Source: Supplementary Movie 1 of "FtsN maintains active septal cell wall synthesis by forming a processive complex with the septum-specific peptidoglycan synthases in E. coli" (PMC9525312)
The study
The authors use live fluorescence imaging, including single-molecule tracking, to study how FtsN is organised and how it moves at the division site (septum) of living Escherichia coli, and how this relates to FtsZ and to septal cell wall synthesis.

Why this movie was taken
It is an example from the FRAP (fluorescence recovery after photobleaching) experiments on the FtsN-ring at midcell. The cells (strain EC4240) make GFP-FtsN as their only FtsN; the grey signal is GFP, so it reports where FtsN is. A focused 488-nm beam bleached half of the ring in the right-hand cell (cyan arrow). The left-hand cell (yellow arrowhead) was not bleached and is the control. The yellow outlines appear to mark the cells. Single panel; one image per second, 50-ms exposure; the printed clock runs from -1 s (before bleaching) to 150 s. Scale bar 500 nm.

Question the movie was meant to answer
Is the FtsN-ring static or dynamic, that is, does GFP signal return to the bleached half, and if so how fast and how completely?

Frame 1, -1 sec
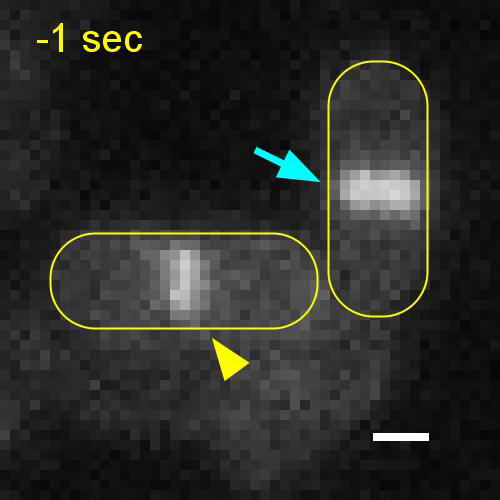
Both cells have gathered FtsN into a ring at midcell, so each has an assembled division machine and is probably starting or carrying out constriction. FtsN is anchored in the inner membrane by a single helix. From other work, its short cytoplasmic tail binds FtsA, which links it to FtsZ, while its periplasmic part helps activate the septal wall synthase FtsWI and ends in a SPOR domain that binds glycan strands stripped of their stem peptides. FtsN accumulates late, and the septal wall it helps build creates more binding sites for it.

Here GFP-FtsN forms a band across most of the cell width in both the target and the control cell, as expected for a ring seen from the side; at this resolution I cannot judge how far either has constricted. The fainter signal along the cell bodies probably includes FtsN diffusing in the membrane, plus background. In the target cell the band is bright on both sides, giving the pre-bleach baseline.

Bleaching half the ring will test how long FtsN stays put. Signal could return by movement from the unbleached half, which should then dim, or by exchange with the membrane pool. Little return would mean stable binding. The control reports fading from imaging alone.

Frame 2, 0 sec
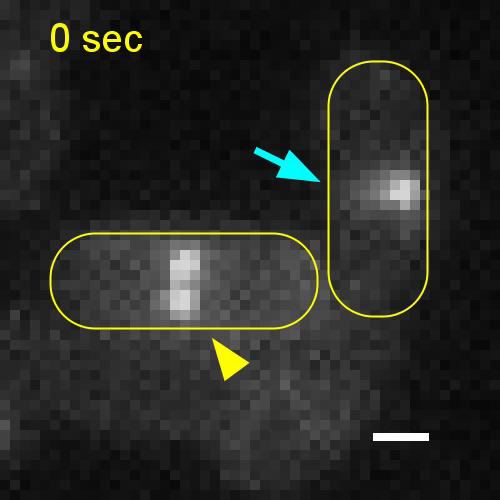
The laser has destroyed the GFP fluorescence on one side of the target cell's ring, but the FtsN itself is presumably still in place there, now dark. The half beside the arrow drops to about 44% of its earlier signal, a faint shoulder, while the opposite half stays a bright spot but also loses nearly a fifth. That shoulder could be GFP that escaped bleaching, blur from the bright half, or a few early arrivals.

The sharp imbalance is already informative: ring FtsN has not mixed between the halves in the first one to three seconds, since each image seems to average about three acquisitions. In other work a single-helix GFP protein diffuses in this membrane at about 0.4 µm²/s (PMC4276291), which would even out a ring this size in under a second, so most of this FtsN is probably held at the septum.

The target's cell body falls by about 30% while the control's body hardly changes, so a good part of the mobile FtsN was probably bleached as well. That will limit how far the ring can recover.

The control ring keeps its signal, so the loss is local. Its two brighter ends fit a ring seen edge-on, though one noisy frame cannot establish rearrangement.

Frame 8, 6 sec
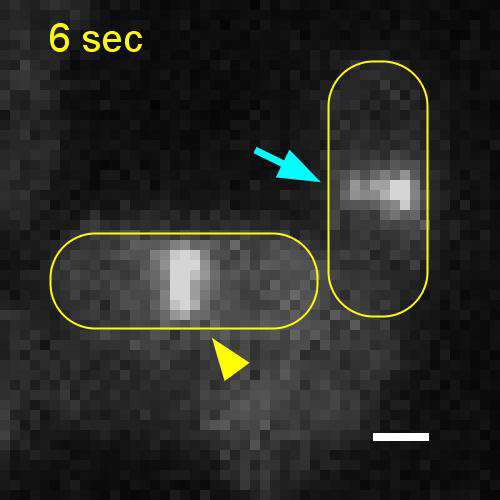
FtsN that can still fluoresce is reappearing in the bleached half of the ring, so the ring seems not to be completely static. The faint shoulder strengthens from the first one or two seconds, has gained about 40% by 4 s and then holds, with signal out to the ring's far edge beside the arrow. The unbleached half still dominates, which fits a largely bound population with a smaller exchanging fraction.

The far edge gains at least as much as the part next to the bright half. From other work, FtsN moving with active septal synthases travels at only about 8 nm/s (PMC10390529), covering some 50 nm in 6 s. Diffusion through the membrane followed by capture is therefore the likelier source, though GFP recovering from a reversible dark state could contribute.

The unbleached half brightens too, by about 15% at 4 to 5 s, and the control ring by several per cent, so a focus or display change probably accounts for part of the rise. The bleached half gains more than either, so some of its return is real. No loss from the unbleached half can be seen yet, and its brightest part is at the display limit.

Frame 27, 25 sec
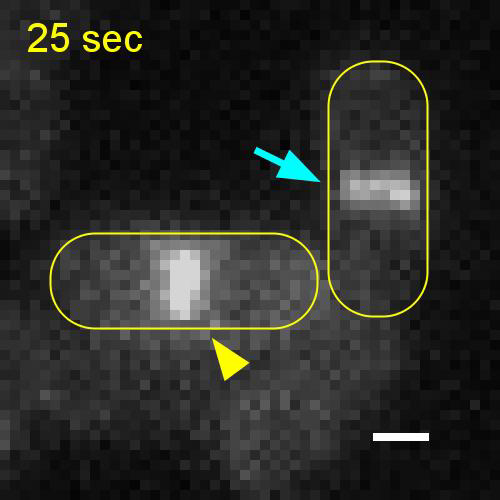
FtsN in the target ring keeps exchanging, and fluorescent molecules now occupy the bleached half along its whole width. Its brightness relative to the other half climbs from about two thirds at 6 s to three quarters at 10 to 15 s, and passes nine tenths by 25 s. Part of the brightening is not exchange: both halves of the target rise together at 16 to 18 s while the control does not, which looks like a focus shift in that cell. The change in balance between the halves is the safer sign of turnover.

FtsN probably detaches from its septal partners within seconds to tens of seconds, diffuses in the membrane and is recaptured at vacant sites. Movement at about 10 nm/s could cover some 250 nm by now and may contribute near the bleach boundary. However, it should fill the half inward from that boundary, whereas the far edge is about as bright as the middle.

The unbleached half drops by about 15% between 22 and 25 s, as redistribution predicts, but it dipped and recovered earlier, so its loss is not yet established.

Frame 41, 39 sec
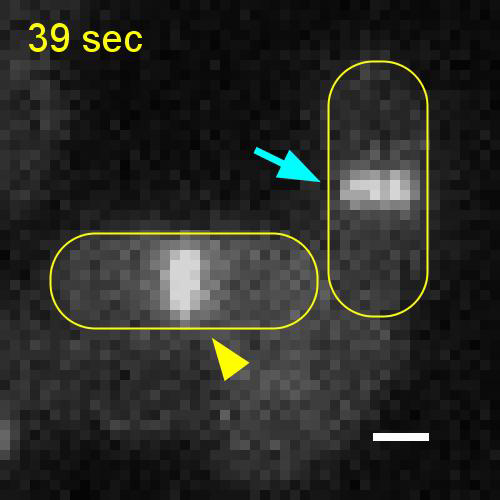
FtsN exchange has gone far enough that the two halves of the target ring are about equal in brightness from 36 to 39 s. The approach is uneven: the unbleached half still leads by 10 to 20% at 30 to 34 s, so the near-parity at 27 to 28 s was not stable, and neither may this one be. With few fluorescent molecules per half, arrivals and departures probably contribute to this flicker, along with camera noise and focus.

The unbleached half has now stayed 10 to 20% below its 3 to 9 s level for most of the time since 25 s, while the control ring has not fallen. That is what redistribution predicts: bright FtsN leaves this half as it appears in the other.

The ring is about 700 nm across, so the far edge lies some 550 nm along the membrane from the bleach boundary. FtsN moving at 10 nm/s would cover only about 390 nm by now, which still favours capture of diffusing molecules there.

Equal halves do not mean full recovery. The once-bleached half shows roughly 80 to 90% of its signal before the pulse, and bleached FtsN is probably now shared around the ring.

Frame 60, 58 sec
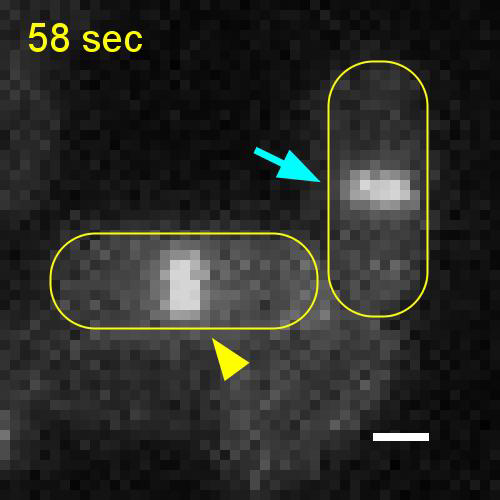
FtsN in the target ring is nearing a balance, with no sustained gain in the bleached half over these 19 s. That half is level with the other or a few per cent ahead from 40 to 50 s, weakens at the edge beside the arrow around 50 to 53 s, recovers by 55 s, and falls slightly behind at 57 to 58 s, when the middle and the unbleached side are brighter. The near-equality has roughly held, without being exact.

A plateau would not mean FtsN has stopped exchanging: once bright and dark molecules are mixed around the ring, their continued swapping becomes invisible. The whole target ring shows only about four fifths of its signal before the pulse, as expected if bleached FtsN is still in circulation. The unbleached half remains about 15% lower than in the first seconds after the pulse, so the two halves have met between their starting levels.

The control changes by only a few per cent, but the noise in empty areas grows as the movie runs, so the display was probably brightened to offset fading. Its steady look is therefore not proof that GFP has been spared.

By now, movement at 10 nm/s could reach the far edge, so distance no longer separates it from diffusion and capture; only the early recovery does.

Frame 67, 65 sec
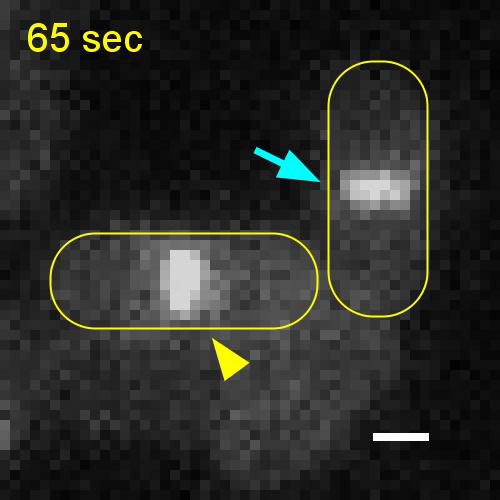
FtsN is now as abundant, in its fluorescent form, in the once-bleached half of the target ring as in the other half, or slightly more so. The halves are about even at 59 to 60 s; from 61 s the once-bleached half pulls ahead, and over 62 to 65 s it leads by 10 to 20%, with the middle of the ring brightest at 63 s. It gains about a tenth while the other side slips by a similar amount.

The lead is too long-lived to be camera noise alone, though its size depends on exactly where the ring is divided. A shift of FtsN clusters, a slight tilt or a focus change could produce it. A bleached half that overtakes the other cannot be explained by a store of bright FtsN stuck on the unbleached side, so most bright and dark molecules have probably mixed.

When the middle is brightest, the signal probably comes from FtsN on the ring's upper or lower face, although a slight focus change would look similar.

The control ring holds its position and brightness, showing the ring persisting, while the target's recovery shows its FtsN being exchanged.

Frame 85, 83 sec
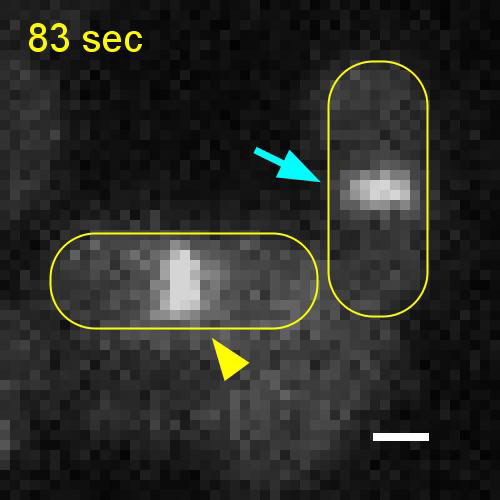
FtsN in the once-bleached half of the target ring reaches its highest level of the movie so far and then falls back. That half leads by 10 to 20% from 66 to 74 s, with fluorescent FtsN out to the edge beside the arrow and both ends of the band bright. The halves are level at 75 to 79 s, and by 80 to 83 s the once-bleached half has dropped by about a fifth, most of it at its far edge, while the other half is unchanged.

Because only one half falls, imaging-related fading or a general focus change is an unlikely cause. FtsN clusters leaving or shifting along that side, or a slight tilt or sideways shift of the ring, fit better. Another movie of this study, at higher resolution, shows FtsN in separate clusters whose share between the two sides swings within ten to twenty seconds, so a rise and fall like this does not need a change in FtsN's overall turnover.

The control ring remains bright, but its core is near display saturation and could hide modest changes.

Neither ring visibly narrows, and constriction in other work takes tens of minutes. FtsN therefore seems to exchange much faster than the septum closes.

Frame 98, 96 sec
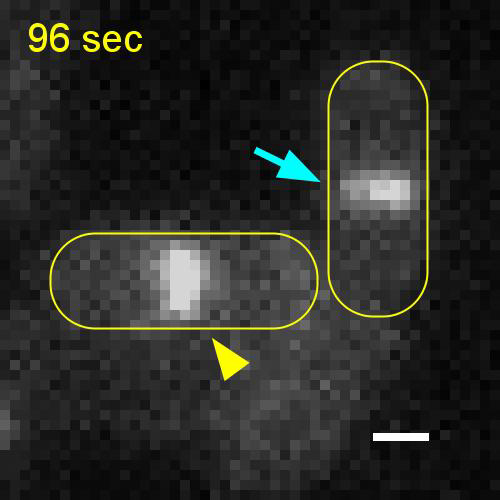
FtsN in the target ring is again unevenly bright, now in favour of the unbleached half. That half has led slightly since about 80 s; the once-bleached half nearly catches up at 88 s, then falls behind clearly from 92 to 95 s, when it shows only about four fifths of the other's brightness, before closing part of the gap at 96 s.

The same half was ahead some twenty to thirty seconds earlier, so the imbalance is a swing that has changed sign. Incomplete mixing alone fits this poorly, because bright FtsN left behind on the unbleached side should have kept that side ahead throughout. FtsN clusters that gather and disperse unevenly around the ring are a likelier cause, and a slight tilt or focus change could contribute.

A small long-bound fraction can still exist beneath these swings: in another movie of this study a single labelled FtsN stays in place at midcell for about 100 s.

The control ring remains bright and in place, so the imbalance is not shared, although its saturated core could hide modest fading.

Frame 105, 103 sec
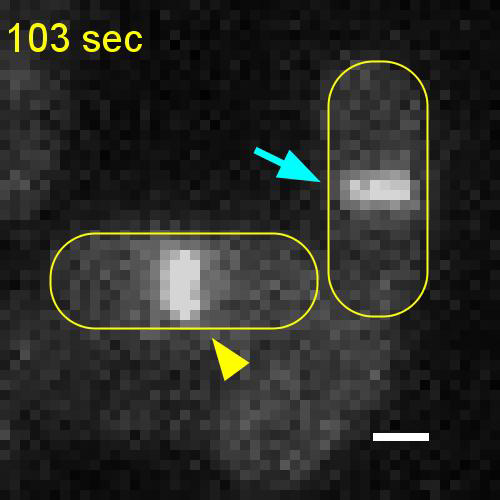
FtsN in the target ring still favours the unbleached half for most of this interval, but the once-bleached side has not lost its ability to hold it. The gap narrows to about 5% at 97 to 98 s, widens again to about 20% at 99 to 101 s, and has almost closed at 103 s, when bright signal reaches nearly to the edge beside the arrow.

The swing is centred on where FtsN sits around the ring rather than how much is there, since the band's overall brightness changes little. Movement at 10 nm/s covers only some tens of nanometres in these seconds, too little to fill the half. Arrival of a few diffusing molecules, a change in a cluster, or focus could do it; noise alone is less likely, because both the gap and its closing last several seconds.

One such closing is not a new recovery phase: the half is no brighter than at 40 s. The control ring persists, bright and in place.

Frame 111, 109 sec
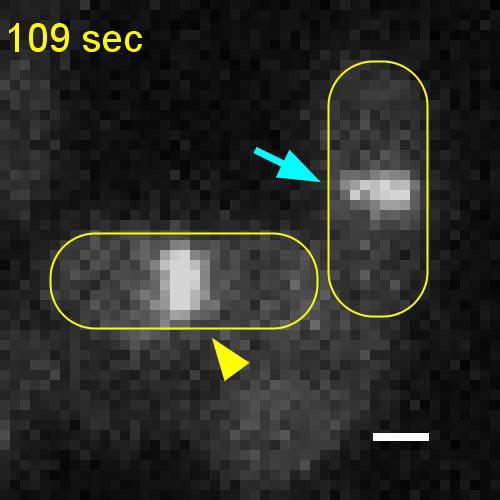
FtsN in the target ring shows no new net recovery over these 6 s; it still favours the unbleached half, by about a tenth, while the once-bleached side keeps a slightly weaker share. Signal spans most of the band at 104 s, then the side beside the arrow weakens from about 105 to 108 s and partly brightens again at 109 s.

Apart from brief near-parity, this bias has now lasted about 30 s. If FtsN molecules stay bound for tens of seconds, as the recovery suggests, a chance excess or a cluster on one side could persist that long without any directed movement. A small fraction that never left the unbleached side may add to it, but the opposite bias between 61 and 74 s shows that such a fraction cannot be the whole cause. One ring cannot separate these; averaging many would.

The control ring stays bright and in place, and nothing suggests that its FtsN is redistributing in step with the target's.

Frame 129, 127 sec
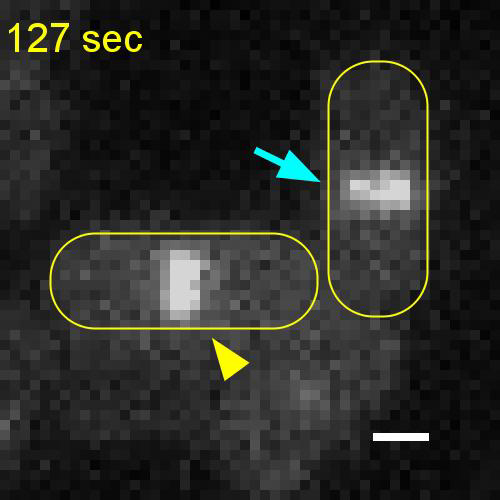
FtsN in the target ring shows no lasting net change over these 18 s, so the exchange visible by FRAP seems to have nearly run its course, although bright and dark molecules are probably still swapping unseen. The once-bleached half briefly leads by about a tenth at 112 to 113 s, is 10 to 20% weaker from 116 to 125 s, and by 127 s has brightened again out to its far edge. The unbleached half also reaches a brief high at 126 to 127 s.

Each swing lasts about five to ten seconds and changes the once-bleached half by a quarter or more, which is larger than camera noise. Clusters of FtsN forming, dispersing or turning out of focus would give changes of this size and pace. The control ring dims by about 5% around 119 to 124 s, so part of that dip may be focus shared by both cells.

The bias returns most often to the unbleached side, which would fit a small long-bound fraction or a persistent cluster there, but the reversals mean that one ring cannot tell these from chance.

Neither ring visibly narrows or moves: the FtsN-ring persists while many of its molecules are replaced.

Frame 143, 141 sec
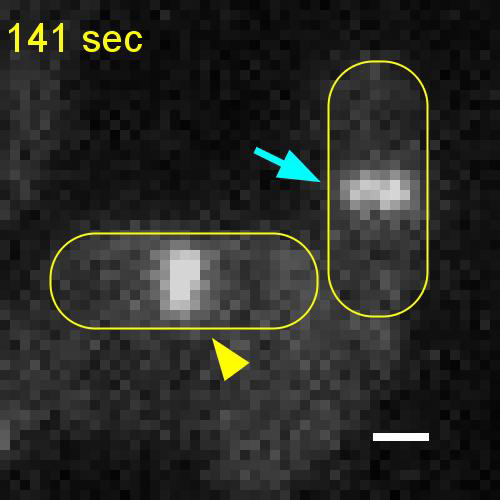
FtsN in the target ring stays near its plateau: the once-bleached half neither catches up for good nor falls back. Fluorescent FtsN spans the band throughout. The two halves are level at 130 and 132 s, but the unbleached side leads slightly at 133 to 134 s and by about 15% at 135 and again at 139 to 140 s, so the small recurrent bias remains unexplained.

Both halves were brighter at 126 to 129 s than from 130 s on. That was a short high: the band has only returned to about its level of 105 to 115 s, so it is not evidence of fading or of net FtsN loss.

The control ring's signal slips by several per cent from 138 to 141 s and its cell body has dimmed as well. Fading from imaging could now be outrunning any display correction, or focus could be drifting; its saturated core hides the amount.

Most visible recovery therefore came within about 40 s. Fading and the unknown share of FtsN destroyed by the pulse prevent judging its completeness by eye.

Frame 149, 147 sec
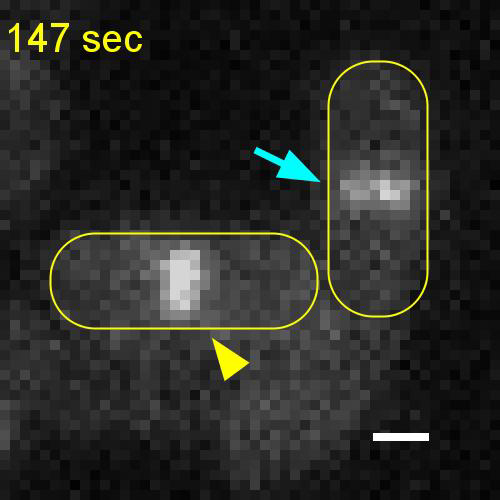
FtsN in the target ring shows no further net recovery; its signal rises and falls around the plateau. Fluorescent FtsN spans the band at 142 to 144 s, with the unbleached side only slightly ahead. The band then weakens from 145 s, first in the once-bleached half and by 146 to 147 s in both, each about 15% below its level at 143 s, until only a small spot on the unbleached side stays bright.

Recovery took tens of seconds, so bound FtsN probably did not leave both halves in about 3 s. The control ring gives a hint: it dims by about a tenth between 139 and 145 s and is recovering by 147 s. The two dips do not coincide exactly, but both cells losing and the control regaining signal within seconds fits small focus changes better than loss of FtsN or photobleaching, which cannot reverse.

Slow fading may still lie beneath these swings, and with so few fluorescent molecules left in the target ring, a few departures could add to its dip.

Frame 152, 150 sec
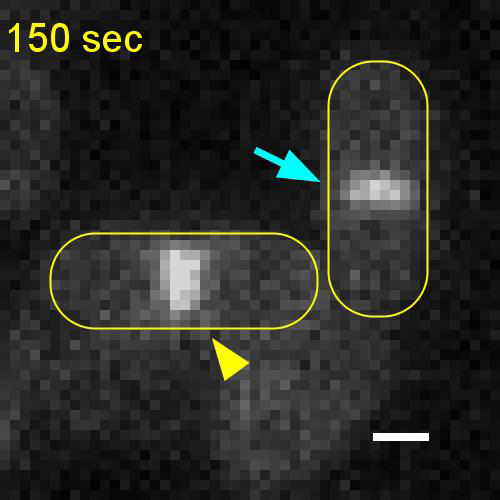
FtsN in the target ring ends the movie with fluorescent molecules shared about equally between the two halves. The once-bleached side regains part of its signal at 148 s while the other stays low, so from 148 to 150 s the middle is brightest and the once-bleached half is level or slightly ahead. The quick, opposite changes after the 147 s dip support focus, tilt or a few molecules rather than bound FtsN leaving for good.

Over the whole movie, the bleached half went from about half of the unbleached half's brightness to parity within about 40 s, while the control ring stayed in place. The FtsN-ring is therefore probably a lasting structure with exchanging members, which would let the septum keep its activator while individual molecules come and go. The early far-edge recovery favours capture of diffusing FtsN, but slow movement with septal synthases could run alongside it, unresolved here. A small long-bound fraction also remains possible.

The target ring ends at roughly 70 to 75% of its signal before the pulse. Completeness cannot be read from that: noise in empty areas has grown by about a third, so the display was probably brightened to offset fading, and the FtsN bleached by the pulse can only be shared, not restored.

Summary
The division machine holds FtsN, a membrane-anchored activator of septal wall synthesis, in a ring at midcell. From other work, FtsN binds FtsA inside the cell, and in the periplasm it acts on FtsWI and binds denuded glycan (PMC9426451). At -1 s GFP-FtsN spans most of both cells' width. At 0 s the pulse leaves the bleached half of the target ring with about 44% of its signal, and also darkens about 30% of the cell-body signal. The sharp imbalance shows that FtsN does not mix freely between halves within the first one to three seconds, so most is probably bound. Fluorescent FtsN reappears from the first seconds, out to the far edge. The bleached half climbs from about half of the other's brightness to three quarters by 10 to 15 s and to parity at 36 to 39 s, while the unbleached half settles some 15% lower than just after the pulse. From then to 150 s the balance swings both ways: the once-bleached half leads at 61 to 74 s, the unbleached half for most of 80 to 147 s, and they are about level at the end. Bound FtsN probably detaches, diffuses in the membrane and is recaptured, with slow movement alongside synthases possible. Neither ring visibly narrows or moves, so the ring persists while its members exchange.

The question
The FtsN-ring is dynamic: GFP signal returns to the bleached half, mostly within about 40 s. The movie answers this part fairly clearly, through -1, 0, 6, 25 and 39 s, because the balance between two halves of the same ring changes, which a general brightening cannot do. Speed is answered only roughly: a single-exponential fit gives a half-time near 10 s, but fits to shorter stretches give 20 to 30 s, and some early brightening is shared by both halves and the control. Completeness is not answered. The bleached half plateaus near 80% of its earlier displayed signal, yet the pulse removed over a third of the ring's signal and part of the mobile pool, so full mixing would not restore 100%. The control is a weak guide to fading: its core is saturated, and the noise in empty areas grows by about a third, so the display was probably brightened over time.

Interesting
1. The far edge of the bleached half gains as much in the first 6 s as the part near the bleach boundary, too early for movement at about 8 to 10 nm/s. This suggests diffusion and capture (moderate confidence; focus, residual fluorescence or reversible dark-state recovery could contribute). Bleaching the whole ring, then repeating with FtsWI inhibited, would test supply from the membrane pool and dependence on synthesis.

2. After parity the balance swings by 10 to 20% either way, each swing lasting several seconds to tens of seconds, which is more than camera noise. FtsN clusters that shift around the ring could explain this (moderate to low confidence; tilt and focus remain possible); a higher-resolution movie of this study shows such clusters changing their share between the two sides within ten to twenty seconds. Averaging many rings and bleaching either side would test it.

3. Fast exchange need not apply to every molecule. In another movie of this study one labelled FtsN stays in place at midcell for about 100 s, well beyond the recovery time here, so a long-bound fraction may coexist with the exchanging one (low confidence for this ring). Single-molecule dwell times with and without the SPOR domain would show how large it is.

